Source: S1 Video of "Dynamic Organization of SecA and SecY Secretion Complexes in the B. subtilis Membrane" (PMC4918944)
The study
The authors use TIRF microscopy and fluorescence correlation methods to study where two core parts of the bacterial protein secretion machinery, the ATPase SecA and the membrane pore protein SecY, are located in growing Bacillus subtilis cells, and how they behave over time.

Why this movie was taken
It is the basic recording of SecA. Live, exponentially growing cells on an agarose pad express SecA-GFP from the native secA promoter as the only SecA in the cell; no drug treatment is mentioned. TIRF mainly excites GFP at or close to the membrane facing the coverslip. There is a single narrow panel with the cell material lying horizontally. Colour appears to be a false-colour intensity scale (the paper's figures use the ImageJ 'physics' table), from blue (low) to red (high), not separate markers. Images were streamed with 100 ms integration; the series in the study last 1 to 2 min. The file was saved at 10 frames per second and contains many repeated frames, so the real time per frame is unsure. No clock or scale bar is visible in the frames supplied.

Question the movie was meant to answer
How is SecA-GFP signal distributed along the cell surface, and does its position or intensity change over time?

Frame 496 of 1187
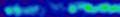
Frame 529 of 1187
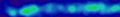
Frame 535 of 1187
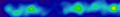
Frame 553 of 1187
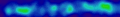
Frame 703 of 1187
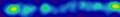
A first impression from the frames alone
The same membrane is nearly empty of SecA for a long period and later carries the densest cluster. The central stretch is close to background in frames 496, 535, 542 and 576, holds only small clusters at 553 and 610, and then has the strongest cluster at 847, 868 and 877. If two file frames equal 0.1 s, the depletion lasts seconds, although about half of the pattern changes within 0.1 s elsewhere. A freely mobile pool should refill such a gap quickly, so local affinity or access for SecA may switch slowly. Candidate causes are local preprotein or ribosome supply, lipid state, or membrane moving relative to the coverslip.

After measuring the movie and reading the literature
A temporary dim stretch in SecA cell chain
In one recording, a stretch around the junction of two chained bacteria lost about a quarter of its expected secretion-motor signal for several seconds and then refilled; ordinary slow fluctuation or slight movement of the chain could explain this as well as chemistry.

SecA drives secretion through the SecY pore and moves between cytosol and membrane. The first reader saw a central stretch nearly lose SecA and later carry the densest cluster, and proposed a slow local switch in affinity. The tests that would decide the cause, a membrane marker and labelled SecY or ribosomes in the same chain, cannot be run here, and there is one event in one SecA movie.

The dim stretch is there. After inverting the exact colour table, columns 38-67 fall from 0.90 of the chain mean to 0.67 in frames 490-590, and to 0.70-0.78 of their own bleaching curves while the chain is at 0.96. The core lasts about 5-7 s if two file frames are 0.1 s. The stretch is dim rather than empty, and it is back to about 0.9 long before the cluster. The cluster, brightest in 19 of 25 images, sits at columns 58-62, on the edge of the stretch, where a hotspot had already been at frames 390-440. The paper's outline of what appears to be this chain puts a junction near column 50, so two cells are involved.

Is it unusual? A fast-only process gives shorter gaps, so simple rapid mixing does not describe the pattern. Surrogates with the measured spectrum give gaps this long: corrected for choice of width, p = 0.11, and an injected gap is found in 30 of 30 trials. But they include the event's own power, and simulated independent foci give such gaps in 0 of 30 runs per setting. Something varies coherently over a larger distance.

The most economical reading is slow turnover of binding, as the authors report: hotspots living 3-12 s. Movement against the coverslip is the main rival. Brightness covaries across this junction (0.65), but not across the other (-0.27). The chain moved sideways by about 1 px around the refill, but moved back later without such a deep gap. The gap segment looked wider, but widening goes with dimness in 8 of 8 segments. The pole edge does not follow the gap. A coordinated biochemical change in two cells is not excluded.

The SecY movie shows no exceptional gap (0 of 1). All five figures were viewed; the EPS supplements could not be. Other SecA work describes slow or immobile fractions, not this gap. I score it low: seen, one dim episode; untested, its cause.

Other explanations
1) Chain moving relative to coverslip or focus: about 25%. For: the gap spans two cells; slow brightness covaries across this junction (0.65 at 12 columns, 0.49 without the event, elsewhere -0.03); the chain moved sideways by about 1 px around the refill; the gap segment was wider than in its other dim periods (9.44 against 8.82 px, n = 5 windows). Against: width rises with dimness in all 8 of 8 segments (r -0.33 to -0.66), so widening is not specific; the chain moved back by about 0.9 px after about frame 900 without such a deep gap; junction 2 covaries negatively (-0.27), so 1 of 2 junctions; pole edge does not follow the gap (r = 0.17) and onset was not sharp or simultaneous.
2) Local binding supply or affinity changing slowly (preprotein, ribosome, SecY, lipid): about 20%. For: a fast-only process gives at most 20 images against 34-37 observed; independent foci also fail. Against: needs a coordinated change on both sides of a junction; no second marker; surrogates do not exclude chance.
3) Bleaching, display scaling or repeated frames: under 5%. Gap 0.70-0.78 after bleach correction while chain is 0.96; 594 of 594 sampled images differ. Saturation in 50 frames cannot make a low.

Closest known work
PMC4918944 (source, opened) is nearest: same movie, hotspots turning over in 3-12 s, accumulation and dissipation over seconds, about a third of SecA slowly moving (D 0.03). What is left as new is only one broad dim stretch across one junction, with cause unknown.
PMC7809386 (passages opened): E. coli single-molecule SecA, evenly spread, about 23% temporarily immobile; same slow pool, no such gap in passages read.
PMC10930709 (passages opened): B. subtilis SecA localization mimics ribosomes and accumulates at midcell between nucleoids before division; relevant to ribosome supply; no gap in passages read.
PMC10552229 (passages opened): B. subtilis SecA foci and three diffusive states; no depletion in passages read.

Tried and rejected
Pole-edge position as a tilt gauge: no relation (r = 0.17). Lateral centroid: r = -0.64 at cols 38-49 but also -0.44 to -0.48 in three other segments, so whole-chain drift. Simultaneous onset as the mark of an optical jump: steps spread over frames 455-489, R2 0.28-0.56 in cols 38-61. Widening as a sign of defocus: occurs with dimness in 8 of 8 segments. Independent-foci simulation: roughly matches the autocorrelation but not the broad gap. The p of 0.017 was not kept because the width was chosen after seeing the gap.

